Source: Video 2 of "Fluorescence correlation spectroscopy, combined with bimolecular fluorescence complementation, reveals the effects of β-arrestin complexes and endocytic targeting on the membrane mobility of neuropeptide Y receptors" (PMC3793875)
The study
The authors tag NPY receptors, which are G protein coupled receptors, with green fluorescent protein in human HEK293-derived cells. They use live imaging, fluorescence fluctuation methods and photobleaching recovery to study how normal and mutated receptors behave at the plasma membrane with and without the agonist NPY.

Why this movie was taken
It is one of a pair of live confocal time courses, the other showing the unmutated Y1 receptor. Here 293TR cells express the Y1 6A receptor, in which six serine/threonine residues of the C-terminal tail are changed to alanine, fused to superfolder GFP; expression is induced with tetracycline. Green shows the tagged receptor; there is no other marker. The treatment is 100 nM NPY, given as 10 min in the caption. Live imaging in this study was at 37 °C with a 63× oil objective. Single panel, 80 frames. Frame interval, scale and the exact frame of NPY addition are not stated.

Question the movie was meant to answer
Does the distribution of this mutant receptor in the cells change during NPY treatment, and if so, when and where?

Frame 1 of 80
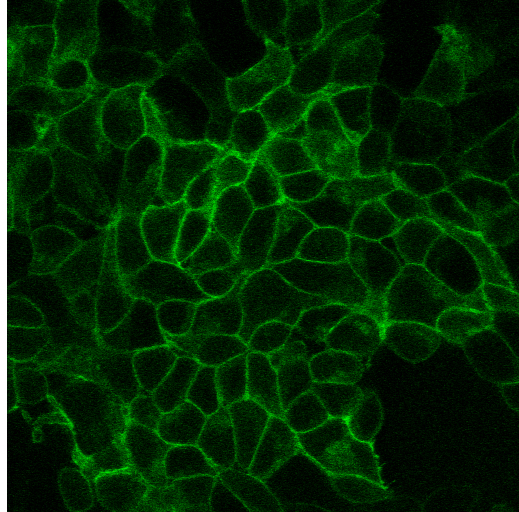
These HEK293-derived cells make the Y1 6A receptor fused to superfolder GFP after tetracycline induction, so the signal reports where receptor protein sits, not whether it is active. Y1 is a Gi-coupled receptor. In the normal receptor, other work shows that NPY binding leads kinases to phosphorylate serines and threonines in the C-terminal tail; β-arrestin then binds and helps pass the receptor to clathrin-coated pits, and it collects in endosomes within minutes. The 6A mutation removes six of those tail residues, so the experiment asks whether 100 nM NPY can still move the receptor inward.

At this point the receptor is mainly at the plasma membrane. It forms continuous outlines around most cells, strongest where neighbours touch and their two membranes add together, while most cell interiors are dim, with few discrete spots that would suggest endosomes. The mutant therefore folds and reaches the surface well. Expression varies between cells, and a few contain a diffuse internal haze, probably receptor still in the secretory pathway, or membrane caught at a grazing angle where cells overlap. This looks like an unstimulated distribution, although the moment of NPY addition is not marked. Internalisation would appear as new cytoplasmic puncta and weaker outlines.

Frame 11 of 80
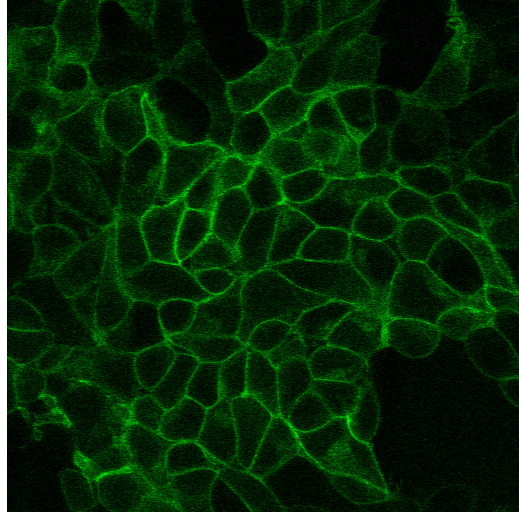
The Y1 6A receptor stays at the plasma membrane over this interval. The outlines remain continuous and about as strong at cell-cell contacts, and no lasting cytoplasmic puncta build up. The diffuse haze stays in largely the same few cells without breaking into endosome-like spots, which fits a secretory pool or obliquely cut membrane better than newly internalised receptor. Because neither the frame interval nor the time of NPY addition is known, this could be baseline or an early lack of response, so it does not yet show that the mutant resists internalisation.

The cells themselves are active. A small cell on the margin of the large gap, rounded at frame 1, elongates along the gap from about frame 5 toward the bright contact at the gap's corner, probably spreading over newly exposed substrate. The triangular cell below it loses much of its spiky edge. At a free border near the top of the field, one cell pushes out a folded, looping protrusion that lengthens from about frame 6. These are probably actin-driven spreading, ruffling and retraction carrying receptor-bearing membrane along. Contacts within the sheet shift only slightly, so local outline changes there need not mean receptor loss.

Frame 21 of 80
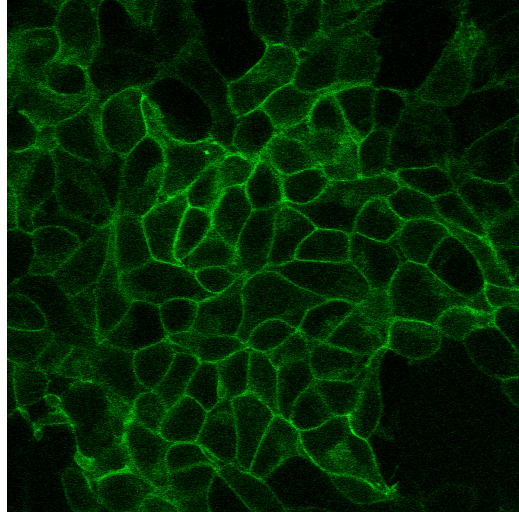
The Y1 6A receptor still stays overwhelmingly at the plasma membrane. Outlines remain continuous and about as strong through the middle of the sheet, and the diffuse haze in a few cells does not break up into many spots. The most distinct exception is a single bright punctum, which appears by frame 12 just inside the border of one upper-central cell and persists to frame 21, shifting only slightly. It could be an endosome or other receptor-rich vesicle, or a small membrane fold or fragment lying on the cell. Agonist-driven endocytosis should produce many puncta across many cells, so this isolated one does not show a response to NPY.

The marginal cell completes its move along the large gap: its extending end meets the corner contact by about frames 15 to 19, and by frame 21 a continuous cell edge lines that side of the gap. The bright, thick membrane at the corner thins and draws out as this happens, probably because stacked membrane unfolds between the joining cells and not because receptor is removed, since nearby outlines keep their signal. At the upper free border the looping protrusion collapses into a broader, ruffled end.

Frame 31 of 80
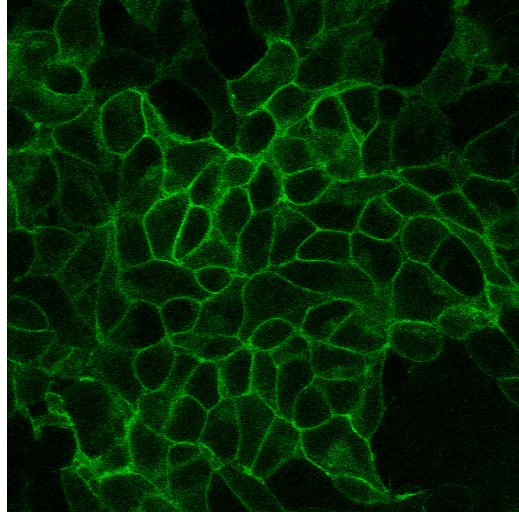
The Y1 6A receptor still sits mainly at the plasma membrane, and what changes is a few short-lived spots. The bright punctum in the upper-central cell fades by about frame 24 and is gone by 26. Another appears in a nearby cell at frames 28 and 29, just inside its border with the bright elongated cell, and is absent at 31. Such spots are probably single vesicles or membrane fragments drifting through the thin optical section, so their disappearance need not mean recycling or degradation. They do not accumulate, outlines stay continuous, and the haze stays diffuse, so there is still no sign of a coordinated endocytic response. Whether NPY is present yet remains unknown.

Free edges keep remodelling: at the tip of the cell bordering the large gap, the tuft of short spikes gives way to a longer, tapered process along the gap, probably actin-driven extension that carries receptor-bearing membrane outward.

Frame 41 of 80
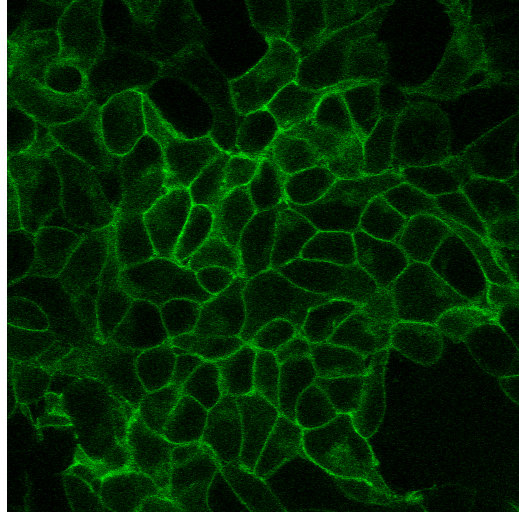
The Y1 6A receptor is still held mainly at the plasma membrane halfway through the movie. Outlines stay continuous and about as strong, and the hazy cells show no build-up of endosome-like puncta. The companion recording of the normal Y1 receptor looks very different at this point: puncta multiply from about frame 30 to 32, its outlines turn dotted, and spots fill many cells by frame 41. If both recordings followed the same schedule, NPY is already acting here, and the mutant's stillness fits loss of tail phosphorylation sites that help recruit β-arrestin. In other work the C-terminal tail is involved in arrestin-dependent uptake of Y1 (PMC3563083).

Membrane remodelling continues, probably driven by actin. The tapered process beside the large gap bunches into a thick, bright and then ruffled mass by about frames 36 to 38, while a fine thread still runs on from it along the gap at frame 41. Near the far end of the gap's upper border, membrane gathers into a broad bright fold. Near the upper free border, the ruffled cell spreads into a broader lamella around a small opening. Within the sheet, one contact thickens from about frame 37, and a short line of membrane parts from the lower end of a bright elongated cell around frames 39 to 41. Such local gains come from membranes that bunch or tilt and need not mean more receptor.

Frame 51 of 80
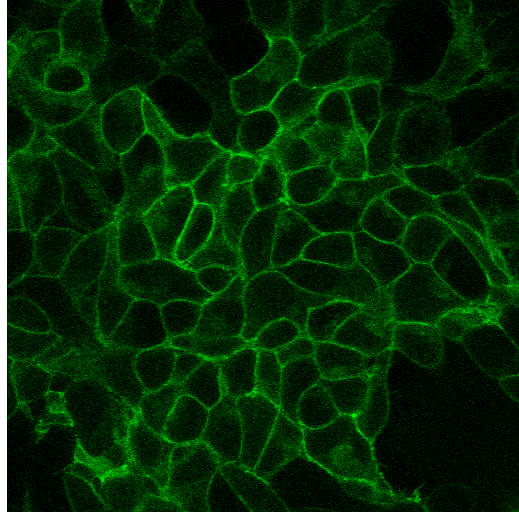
The Y1 6A receptor remains at the plasma membrane, with no build-up of puncta and no general weakening of the outlines. One compact spot is distinct throughout this interval, beside the dark central area of a single rounded cell right of centre, within a patch of haze. A similar spot already sat there in the first few frames, so it is probably a long-lived receptor-rich compartment near the nucleus, or endosomes clustered there, and not new uptake. In the companion recording the normal receptor fills many cells with spots over these same frames. If the schedules match, this continued surface retention fits impaired internalisation of the mutant.

In the upper-central hazy group, part of the diffuse signal gives way to rounded cell outlines between about frames 43 and 51. This favours overlapping or obliquely cut membrane over a secretory pool for at least some of that haze, as cells shift through the optical section. Nearby, the bright knot where several cells meet, present since the start, keeps about the same size, as expected where several membranes stack. At the lower end of the bright elongated cell, the parting membranes open into a small loop by frames 43 to 46 and close again by about 51, probably a pocket between cells, though it could be a large vesicle.

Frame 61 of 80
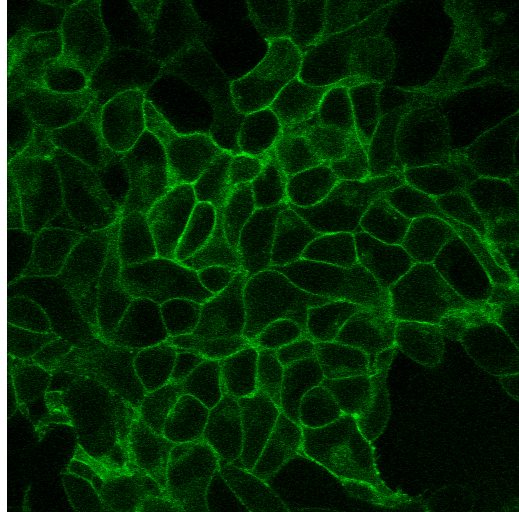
The Y1 6A receptor remains overwhelmingly at the plasma membrane, but a few small, faint puncta now lie inside two more cells right of centre. A short row along one cell's inner border and a spot in its neighbour show from about frames 54 to 56 and are weak or shifted by frame 61. The more distinct spot in the rounded cell below them is not new: it persists from earlier frames. The new ones could be early endosomes carrying a little receptor, through slow constitutive uptake or weak NPY-driven uptake that does not need the mutated tail sites. They are few and close to the noise, the number of spots inside cells across the field does not rise, and outlines show no clear loss, so a slight focus change exposing existing vesicles is also possible. Whether they accumulate will decide.

Membrane remodelling continues: the bright knot where several cells meet begins to shrink by frame 61, as its stacked membranes probably separate or shift. Beside the large gap, membrane thickens again at the junction of the marginal cell with the triangular cell below it. There the spiky tip flattens while short projections roughen the free edge, probably through actin-driven protrusion and retraction.

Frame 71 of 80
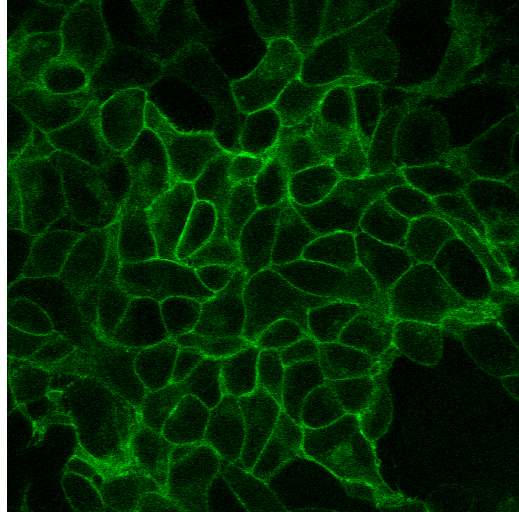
The Y1 6A receptor is still held at the plasma membrane, and the faint puncta that raised the possibility of slow uptake have not accumulated. The long-lived spot in the rounded cell right of centre blurs from about frame 63 and is no longer evident by frame 71, while neighbouring interiors stay dim and outlines remain continuous. That weakens the case for progressive endocytosis. The brief puncta were more likely occasional vesicles crossing the optical section, and the long-lived spot probably dispersed or left it, though sparse constitutive uptake remains possible. If NPY has been present for much of the movie, this fits poor internalisation of the mutant, but it does not show whether the receptor still signals.

The cell surface keeps remodelling. The bright knot where several cells meet, which lasted most of the movie, almost disappears between frames 61 and 71. Short spikes now fringe the cell edge along the upper-left opening, probably actin-based filopodia or retraction fibres. Beside the large gap, the thick junction between the marginal and triangular cells stays bright while the triangular cell's tip extends slightly further along the gap. At the lower-left free edge, folded loops collapse into a narrower, spiky process. These changes redistribute receptor-bearing membrane without visibly emptying it of receptor.

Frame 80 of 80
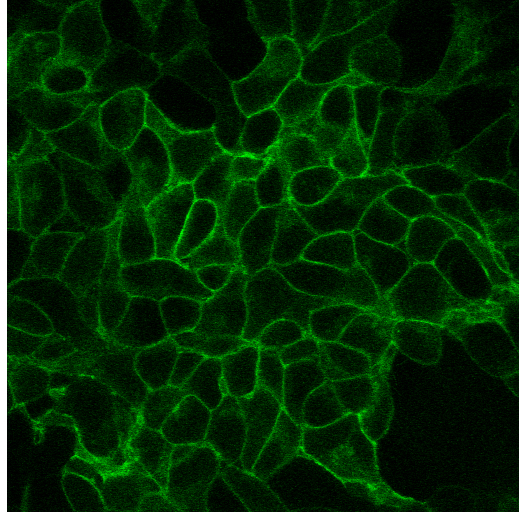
The Y1 6A receptor ends the movie where it began, at the plasma membrane. Outlines are still continuous and comparably strong at cell-cell contacts, and cell interiors show no build-up of puncta, so the sparse spots seen earlier never became a sustained endosomal pool. The normal receptor in the companion movie behaves in the opposite way: spots inside cells rise about fourfold between frames 29 and 38, many later cluster deep in the cells, and they persist to the end. Provided both recordings had the same NPY schedule, the contrast supports the idea that the six tail residues are needed for efficient agonist-driven internalisation, probably through phosphorylation and β-arrestin recruitment. Neither step is imaged here. Slow uptake balanced by recycling, or changes in receptor mobility or clustering below the resolution, would also escape notice.

The cells keep reshaping their surfaces. The ruffled, spiky tip below the large gap smooths into a tapered process by about frame 79, and the fringe along the upper-left opening largely disappears, probably through actin-driven extension and retraction. Receptor-bearing membrane therefore moves while retaining its receptor.

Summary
Y1 is a Gi-coupled receptor. In other work on the normal receptor, NPY triggers phosphorylation of its C-terminal tail, β-arrestin recruitment and clathrin-mediated uptake into endosomes within minutes. Y1 6A lacks six serine/threonine residues in that tail. These cells deliver it to the plasma membrane, where it forms continuous outlines at frame 1 and still does at frame 80. Only sparse spots appear inside cells: one bright punctum around frames 12 to 24, another at 28 and 29, a few faint puncta around 54 to 61, and one longer-lived spot in a single rounded cell, seen in the first frames and until about 63. None accumulates, so most are probably occasional vesicles or membrane folds. The normal receptor in the companion movie instead moves into abundant puncta from about frame 30.

Meanwhile the cells reshape their surfaces, probably through actin. A rounded cell on the margin of the large gap spreads along it and meets the gap's corner by about frame 19. The upper free border spreads into a lamella around a small opening by frame 41, and the tip beside the large gap alternates between spiky, bunched and tapered forms. A bright knot where several cells meet lasts from the start until about frame 60, then disperses. Receptor moves with this membrane. Times are in frames because the interval is not stated.

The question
The distribution of Y1 6A does not visibly change from surface to cell interior at any point. Outlines at frames 1, 21, 41, 61 and 80 are similarly continuous and vary by only a few per cent in strength, and the number of spots inside cells stays near 20 across the field. The same count on the normal receptor rises from about 40 to 150 between frames 29 and 38, so a response of that size would have been seen here. The changes that do occur are local and come from moving or folding membrane. The moment of NPY addition is unmarked in both movies; if they share a schedule, NPY is acting by about frame 30 and the mutant stays at the surface for the remaining 50 frames. The pair supports a need for the six tail residues in efficient uptake, but one field of each receptor cannot exclude differences between recordings. Small or recycling pools, receptor mobility and signalling are not resolved.

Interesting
First, a hazy internal patch persists from frame 1 to 80 in the cell bordering the lower part of the large gap. It could be receptor in the Golgi, or an obliquely cut membrane fold. Its persistence is clear, its identity uncertain. A Golgi marker with z-stacks, and a cycloheximide chase, would separate these.

Second, free edges remodel vigorously while most contacts within the sheet keep their general arrangement. This could be ordinary edge behaviour or partly Gi signalling from retained receptor acting on actin. The marginal cell begins spreading by about frame 5, well before the normal receptor responds in the companion movie, which favours ordinary behaviour for that event. I am confident of the contrast, but not of any link to NPY. Vehicle, a Y1 antagonist or pertussis toxin, with an actin reporter, would test it.

Third, sparse puncta appear and vanish without accumulating. They could reflect slow constitutive uptake with recycling, or vesicles crossing the optical section; confidence is low. The rounded cell's spot predates any known NPY effect and is more likely a standing compartment near the nucleus. Surface-labelled receptor followed in fast z-stacks with Rab5 and Rab11 markers, with and without NPY, would distinguish these.

